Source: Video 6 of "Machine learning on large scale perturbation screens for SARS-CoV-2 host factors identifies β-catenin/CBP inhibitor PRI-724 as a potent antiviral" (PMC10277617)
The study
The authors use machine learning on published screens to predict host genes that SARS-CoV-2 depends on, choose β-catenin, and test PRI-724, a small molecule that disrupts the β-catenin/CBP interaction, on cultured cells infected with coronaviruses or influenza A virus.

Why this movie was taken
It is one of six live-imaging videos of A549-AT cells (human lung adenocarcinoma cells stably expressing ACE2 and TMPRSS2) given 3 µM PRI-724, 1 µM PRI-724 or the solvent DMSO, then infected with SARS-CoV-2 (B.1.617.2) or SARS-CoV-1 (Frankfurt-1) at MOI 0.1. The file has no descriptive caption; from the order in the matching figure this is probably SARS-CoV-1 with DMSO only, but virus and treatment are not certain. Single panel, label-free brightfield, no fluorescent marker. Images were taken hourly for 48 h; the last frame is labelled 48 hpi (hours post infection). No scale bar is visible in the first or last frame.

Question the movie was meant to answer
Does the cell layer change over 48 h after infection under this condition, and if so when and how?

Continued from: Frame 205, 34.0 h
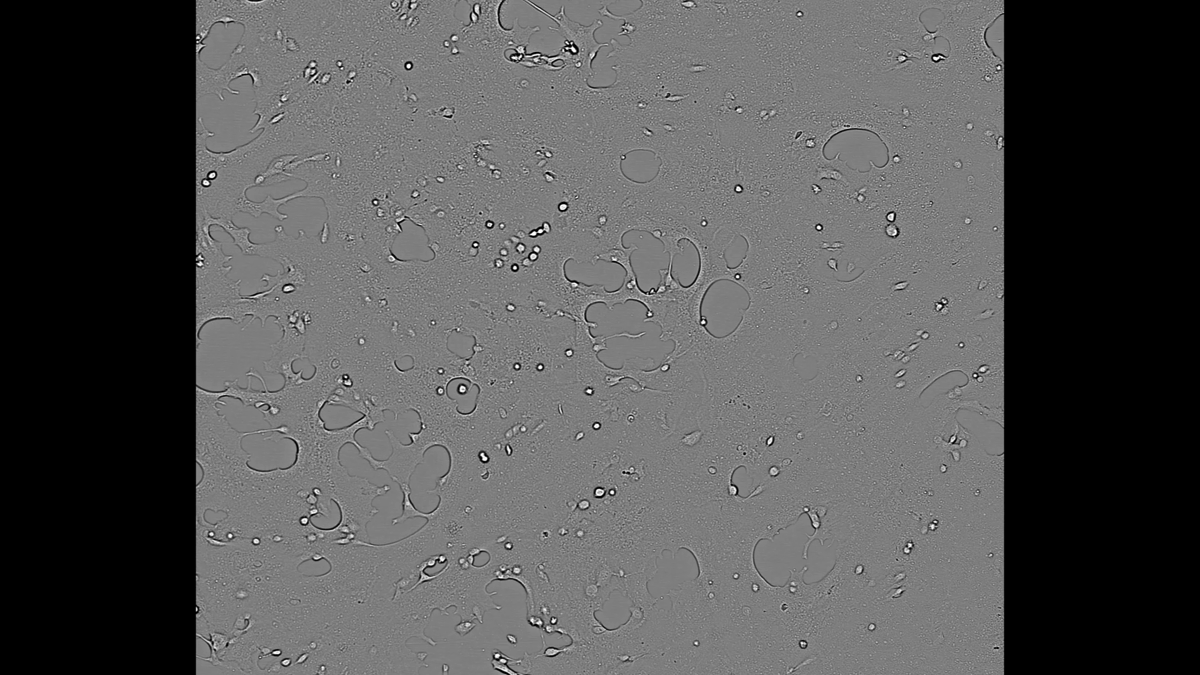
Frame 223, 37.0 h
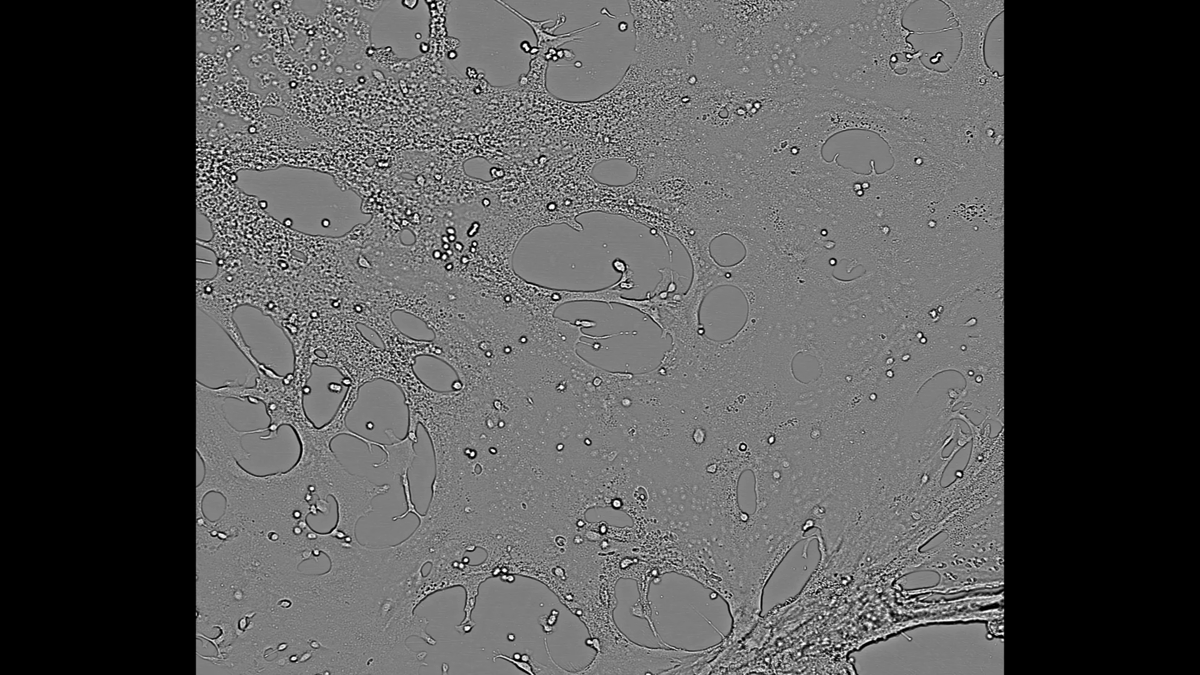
The probable syncytial layer is now contracting on a large scale. Its holes widen only slowly until 35 h. By 36 h, patches of coarse dark granules appear in the upper-left cytoplasm and at scattered sites elsewhere, and within the next hour those at the upper left merge into a broad band. A cluster of round cells beside it is carried toward the band while holes farther away barely move, so the cytoplasm is probably gathering and thickening there. The granules may be vacuoles, crowded organelles or surface blebs, perhaps signs of dying syncytia.

Contraction also overloads the narrow bridges: between 36 and 37 h the upper central holes join into one, leaving stretched remnants. Cytoplasm at the lower right is drawn into taut cables beside a newly bared area, consistent with actomyosin pulling on failing adhesions. The slow widening before this, followed by failure within an hour, is what a coupled sheet would do if load passed suddenly from lost anchors to the rest.

Many pale, nucleus-like discs now lie in continuous cytoplasm without visible borders, strengthening the case for fusion over thinning.

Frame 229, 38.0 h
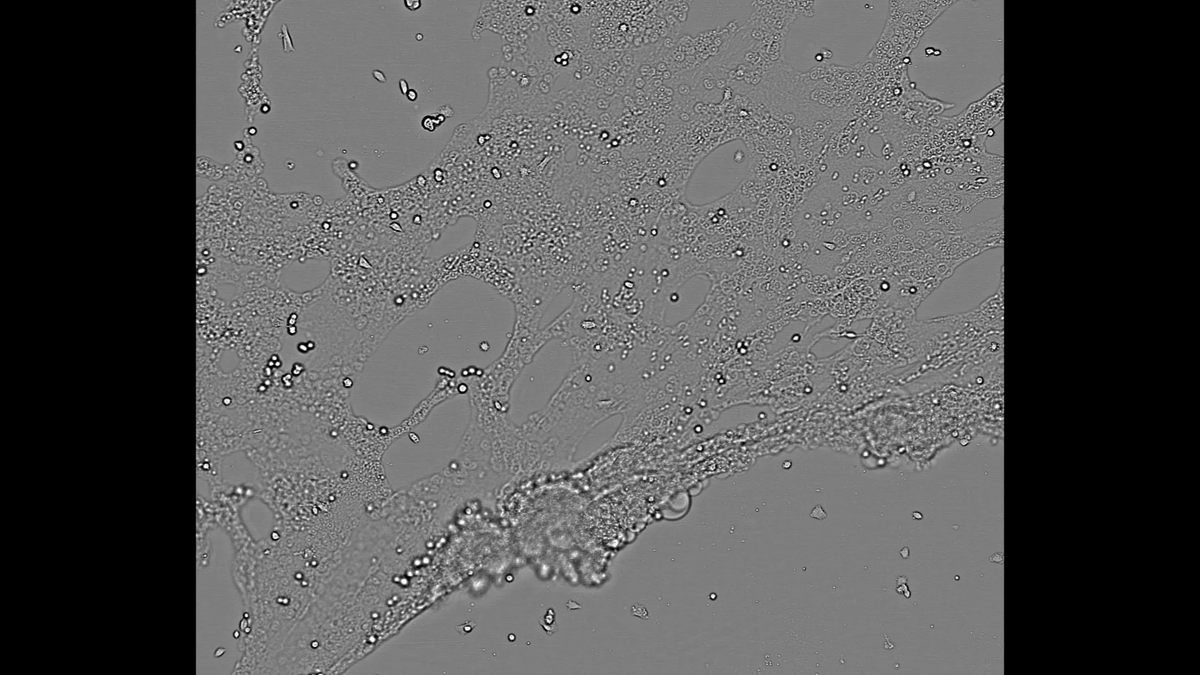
The probable syncytial layer has lost its grip on a large area and recoiled as one connected raft within an hour, much faster than the earlier widening of holes; bare substrate rises from about a tenth to more than a quarter of the field. Near the lower margin, a refractile cell pair and a nearby round cell stay in place while the cytoplasm around them withdraws, so the tissue moved, not the field. They are left on bare substrate with small adherent remnants. Farther up, what seem to be the same round-cell cluster and joined central holes have shifted together down and to the left by about ten rounded-cell diameters. Failing adhesions under actomyosin tension probably let the sheet slide and bunch up.

A second wide gap has torn open at the upper left, where the granular band lay an hour ago. The cytoplasm there has moved off with the raft, much of it probably out of view, and what remains below the gap looks less coarsely granular.

The retreating lower edge gathers into a thick, partly defocused ridge, probably rolled off the substrate. Large blisters bulge from it, suggesting membrane separating from cortex under pressure or during death. Nucleus-like discs now look more crowded, as expected if the cytoplasm is compressed.

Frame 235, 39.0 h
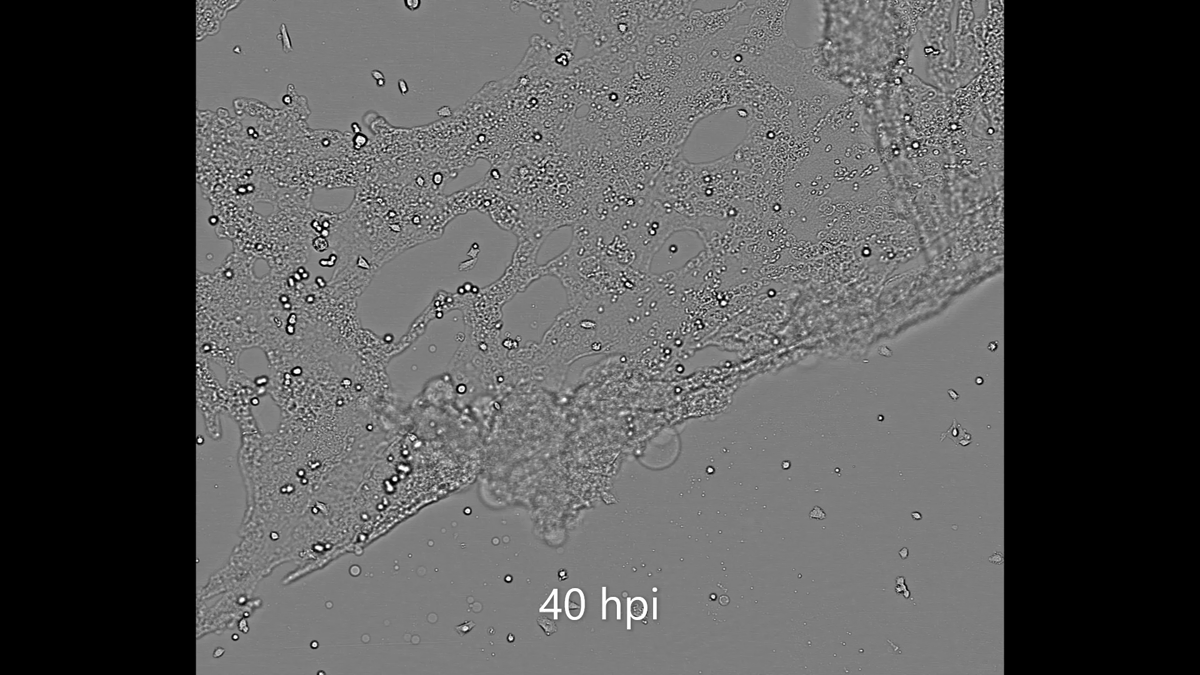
The probable syncytial layer is still peeling off and recoiling as a connected sheet. It now pulls away from the bared lower margin, with the largest retreat at the right. The small remnants left earlier on the substrate have not moved, while the central holes and the ridge have shifted upward together. Upward travel after last hour's slide down and to the left suggests that direction depends on which anchors still hold. Residual actomyosin tension probably drives it, though passive elastic recoil could contribute.

The upper-right sheet has gathered into a thick mass with parallel cables running toward the ridge, as if buckled between surviving attachments. The narrow strand beside the upper-left hole is mostly gone, so it probably snapped.

Along the ridge, what seems to be the same large blister has become wider and paler, and faint round vesicles now dot the bare area. Swelling and shedding of membrane blisters would fit lytic death of the syncytium, but focus also affects the paleness and no permeability dye confirms it.

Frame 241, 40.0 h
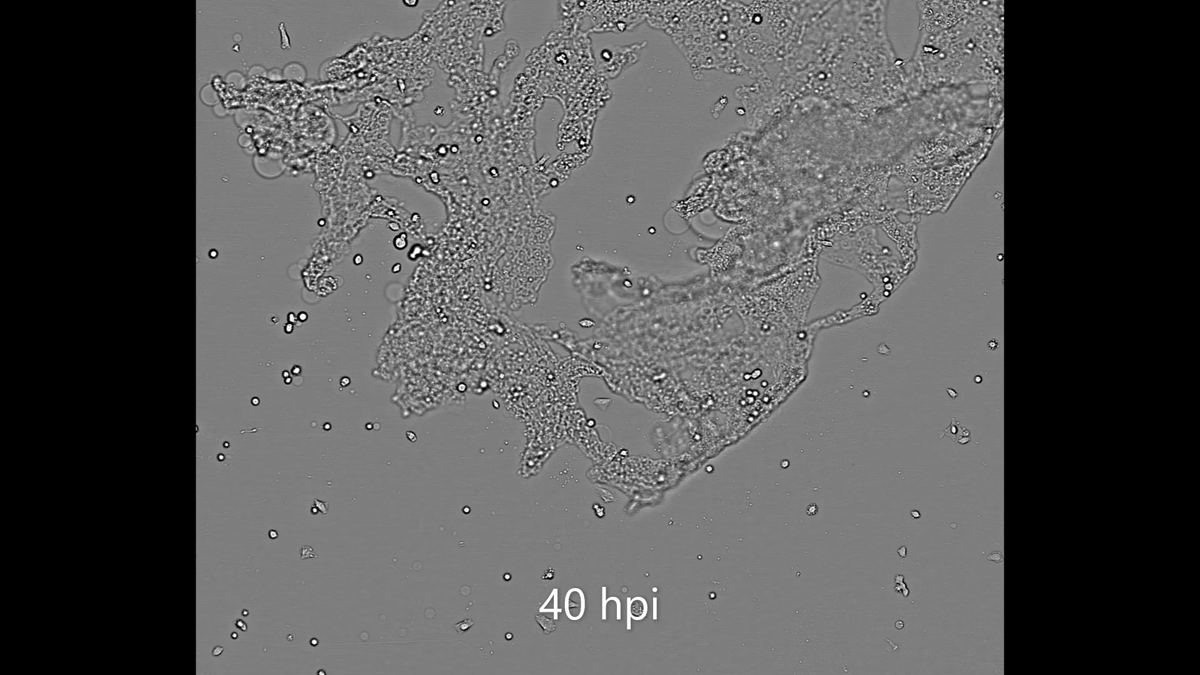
The probable syncytial layer has now lost its left and lower-left anchors, and the connected raft has torn into ragged lobes that recoil inward and upward within the hour. A wide gap opens between the left-hand lobes and a thick, doubled-looking mass at the right, where freed sheet has probably folded over itself. A taut, straight margin still spans the lower right, so tension persists between surviving attachments; residual actomyosin force and passive elastic recoil both remain possible drivers.

Several round cells at the left keep their positions as the cytoplasm withdraws, leaving them on bare substrate. They were therefore attached independently, probably as unfused survivors or dead cells, and my earlier picture of round cells travelling with the sheet applies only to some of them.

The shrunken lobes look coarser and thicker, as expected from compression. Large pale blisters ring several free ends, adding support for membrane failure and lytic death, though brightfield cannot confirm permeability.

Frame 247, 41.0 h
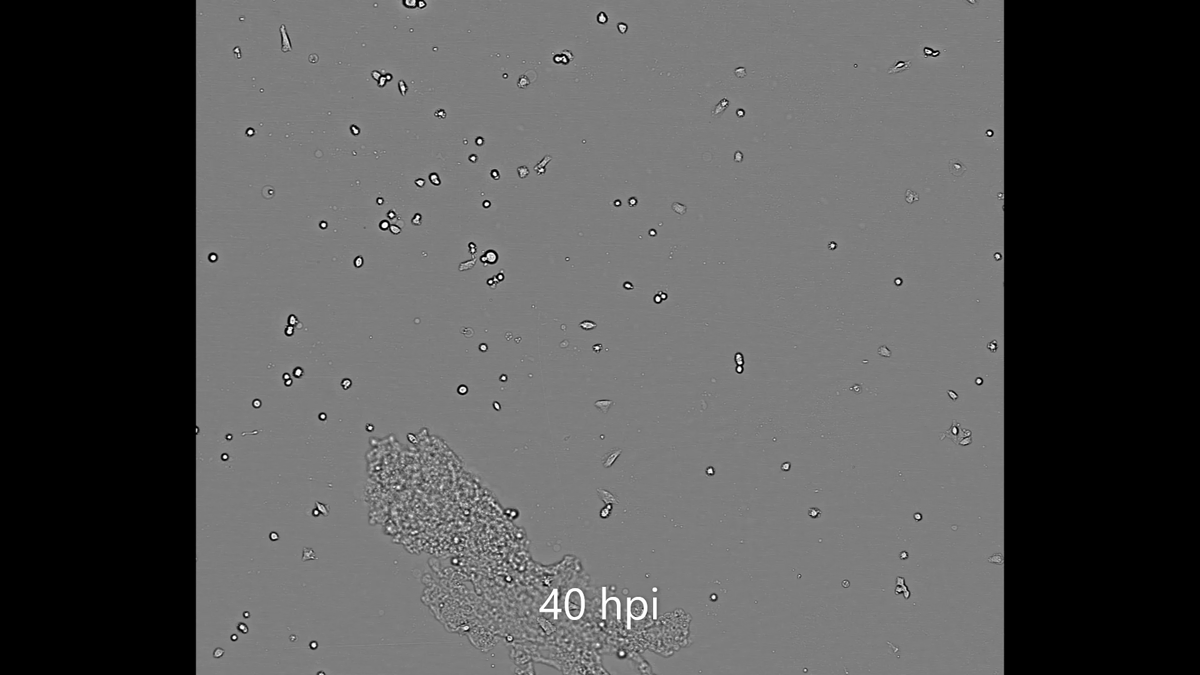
The probable syncytial layer has now lost its last anchors and come off within the hour, leaving almost all of its former area bare. A smaller, lobed raft lies near the lower margin, over substrate that was clear at 40 h. It is probably a torn piece of the same layer, with the rest folded up or carried out of view. An angular flat cell remains in place and still shows through the raft, so the raft has drifted over it rather than spread there. Once free, it was probably moved by medium currents, which may also have contributed to the earlier shifts I attributed mainly to tension.

Many round, spindle-shaped and flat cells stay where they were as the sheet leaves, including some it had overlain. They held the substrate independently and are probably unfused survivors or corpses; brightfield cannot tell which. The large blisters are absent from the visible raft, having perhaps burst, been shed or left with other fragments.

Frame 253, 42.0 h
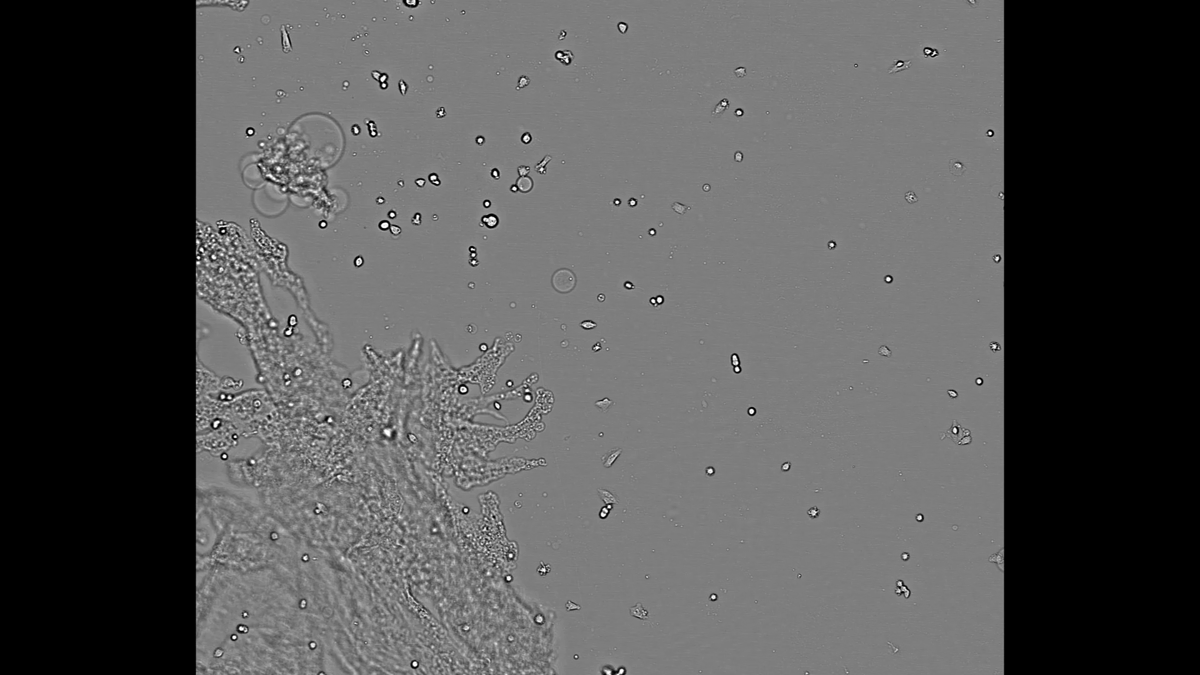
The dead or dying syncytial layer is now floating wreckage, moved by the medium rather than by its own grip. The compact raft has gone from view or been folded beyond recognition, and a much larger sheet lies over the lower left, which was mostly bare an hour ago. It is probably another part of the same layer drifting back. Its parallel folds and partly defocused interior show that it lies above the substrate, while its frayed, beaded fingers are probably torn bridges that recoiled when their anchors failed.

Many unfused cells hold their places beneath or beside it. Flat cells seen through the earlier raft now lie uncovered at the same spots, confirming that it passed over them. A few round cells have moved or appeared, so some are only loosely attached. The bare area shows no regrowth.

A separate granular clump carries large, thin-walled blisters, and similar pale spheres lie free, which fits swelling and shedding of membrane from lysing syncytia.

Correction: not all the large blisters had burst by 41 h; some may simply have left with fragments.

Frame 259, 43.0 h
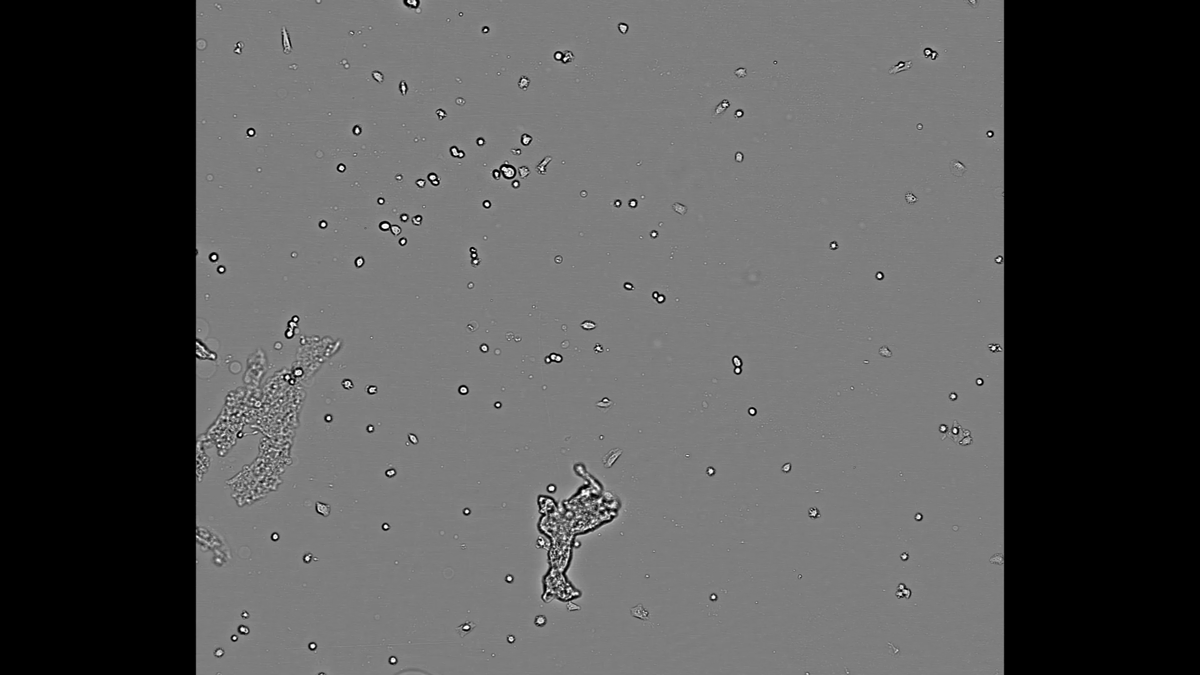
The detached syncytial layer keeps breaking up and drifting away, leaving the substrate to cells that never joined it or have outlived it. The large folded sheet is gone from most of the lower left within the hour, and two smaller pieces now lie in the field: a thin, frayed one at the left edge, and a thick, sharply outlined one with a narrow waist near the lower centre. Both are probably torn from the same layer. The compact piece may have rounded up by residual contraction or simply folded. Its outline is smooth and carries no definite blister; a pale bulge at its broad end coincides with a flat cell that lay uncovered at that site an hour earlier.

Most round, spindle-shaped and flat cells seen through the sheet now lie uncovered at the same spots, confirming that they were anchored independently. A few have disappeared, and new clusters have arrived, so some are loose. No spreading cytoplasm remains around them, and no division or regrowth is evident.

The blistered clump and the free pale spheres near it are also gone, carried off or burst.

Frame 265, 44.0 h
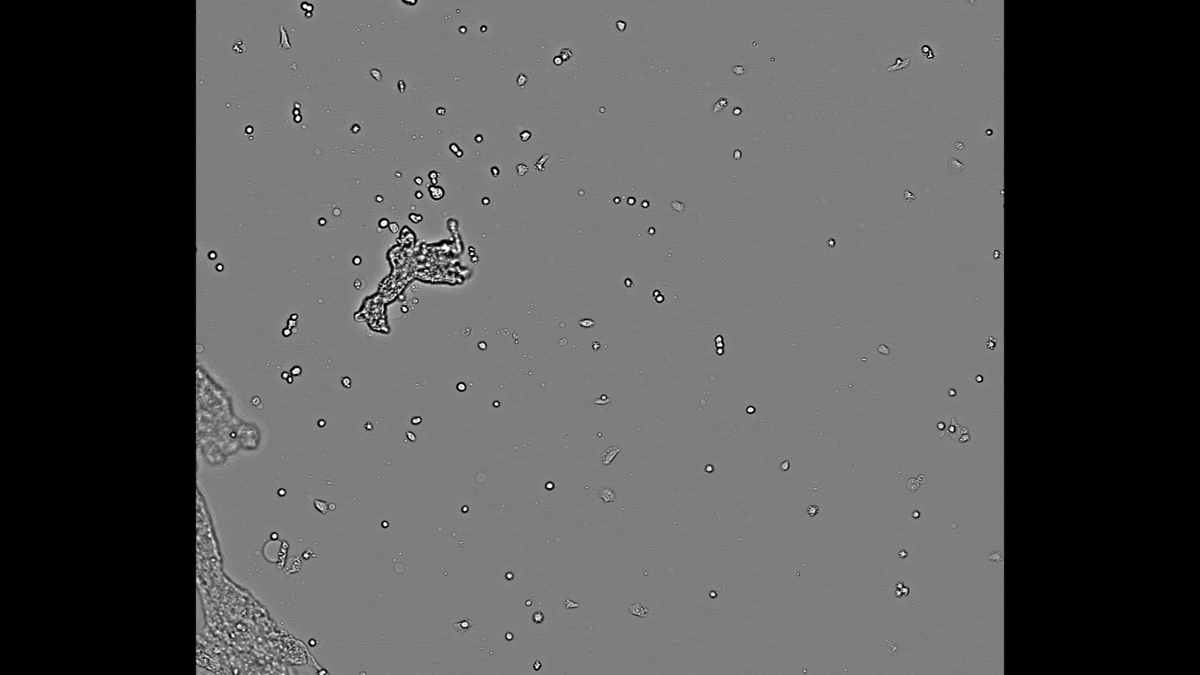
The detached syncytial layer is now moving passively. The waisted piece has travelled from the lower centre to the upper left within the hour, turning as it went but keeping its lobes, narrow waist and trailing finger. Such a rigid trip is drift in the medium, and the lack of further rounding argues against strong ongoing contraction. That it has not frayed suggests its cytoplasm or old junctions still hold it together, as expected of a fused mass. The thin piece at the left edge is no longer recognisable, and larger granular sheets have floated into the left edge and lower-left corner.

Most scattered cells again keep their sites, including flat cells beside and beneath the piece's old position. Some round cells and a three-cell group have moved or left, so their attachment is weak. A few pale vesicles lie near cells, one large one beside two small fragments, consistent with membrane shedding during death, and no flat cell has clearly spread into the bare area.

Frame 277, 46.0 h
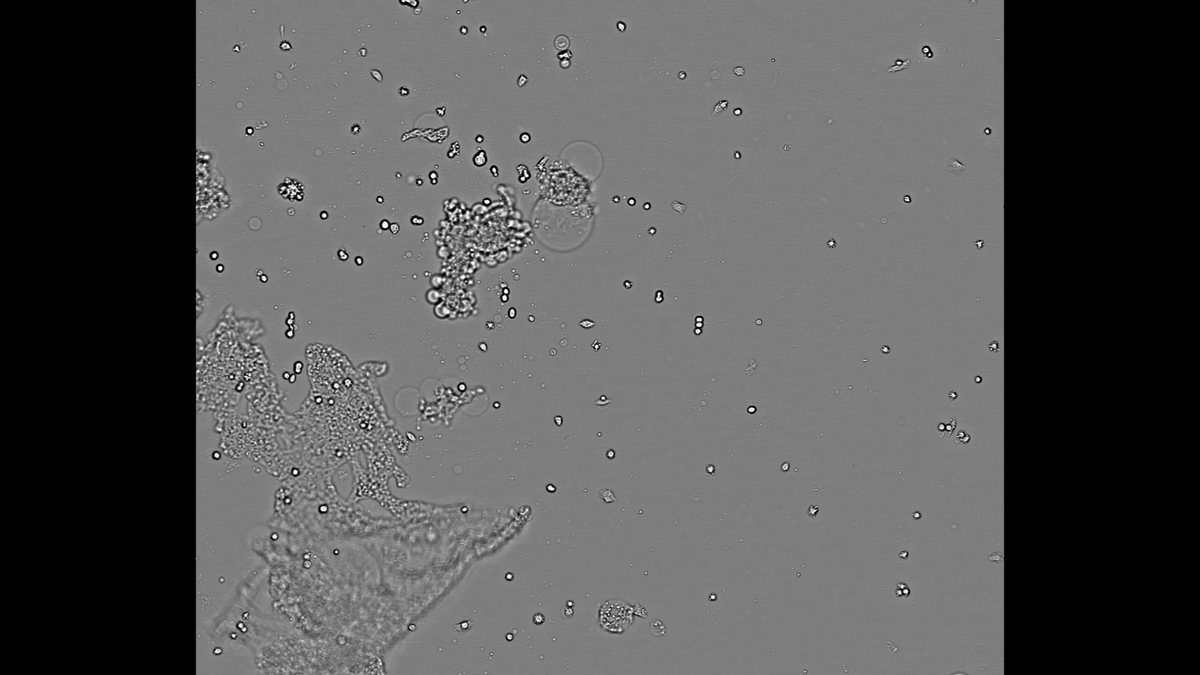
Detached pieces of the probable syncytial layer now seem to be dying by membrane failure. At 45 h a thick mass in the lower left already carries several large, thin-walled balloons, while the waisted piece has only turned and keeps its crisp outline. By 46 h what looks like the same waisted piece, with its finger and narrower lobe still recognisable, is covered in round blisters, and a clump beside it bears two much larger, thinner balloons. The pieces therefore fail at different times. Osmotic swelling, with membrane lifting off a failing cortex, is the likeliest cause. In spike and ACE2 co-cultures, syncytia also bubble and then rupture, through caspase-activated gasdermin E (PMC8384103), but nothing here reports that pathway and lysis needs a permeability dye to confirm. Other folded sheets and a granular disc drift in and out.

The separately anchored cells are failing too. One flat, elongated cell has become a compact round body at the same site by 45 h, and another shrinks to a spiky remnant by 46 h; with no daughters seen, death fits better than mitosis. A few others stay flat.

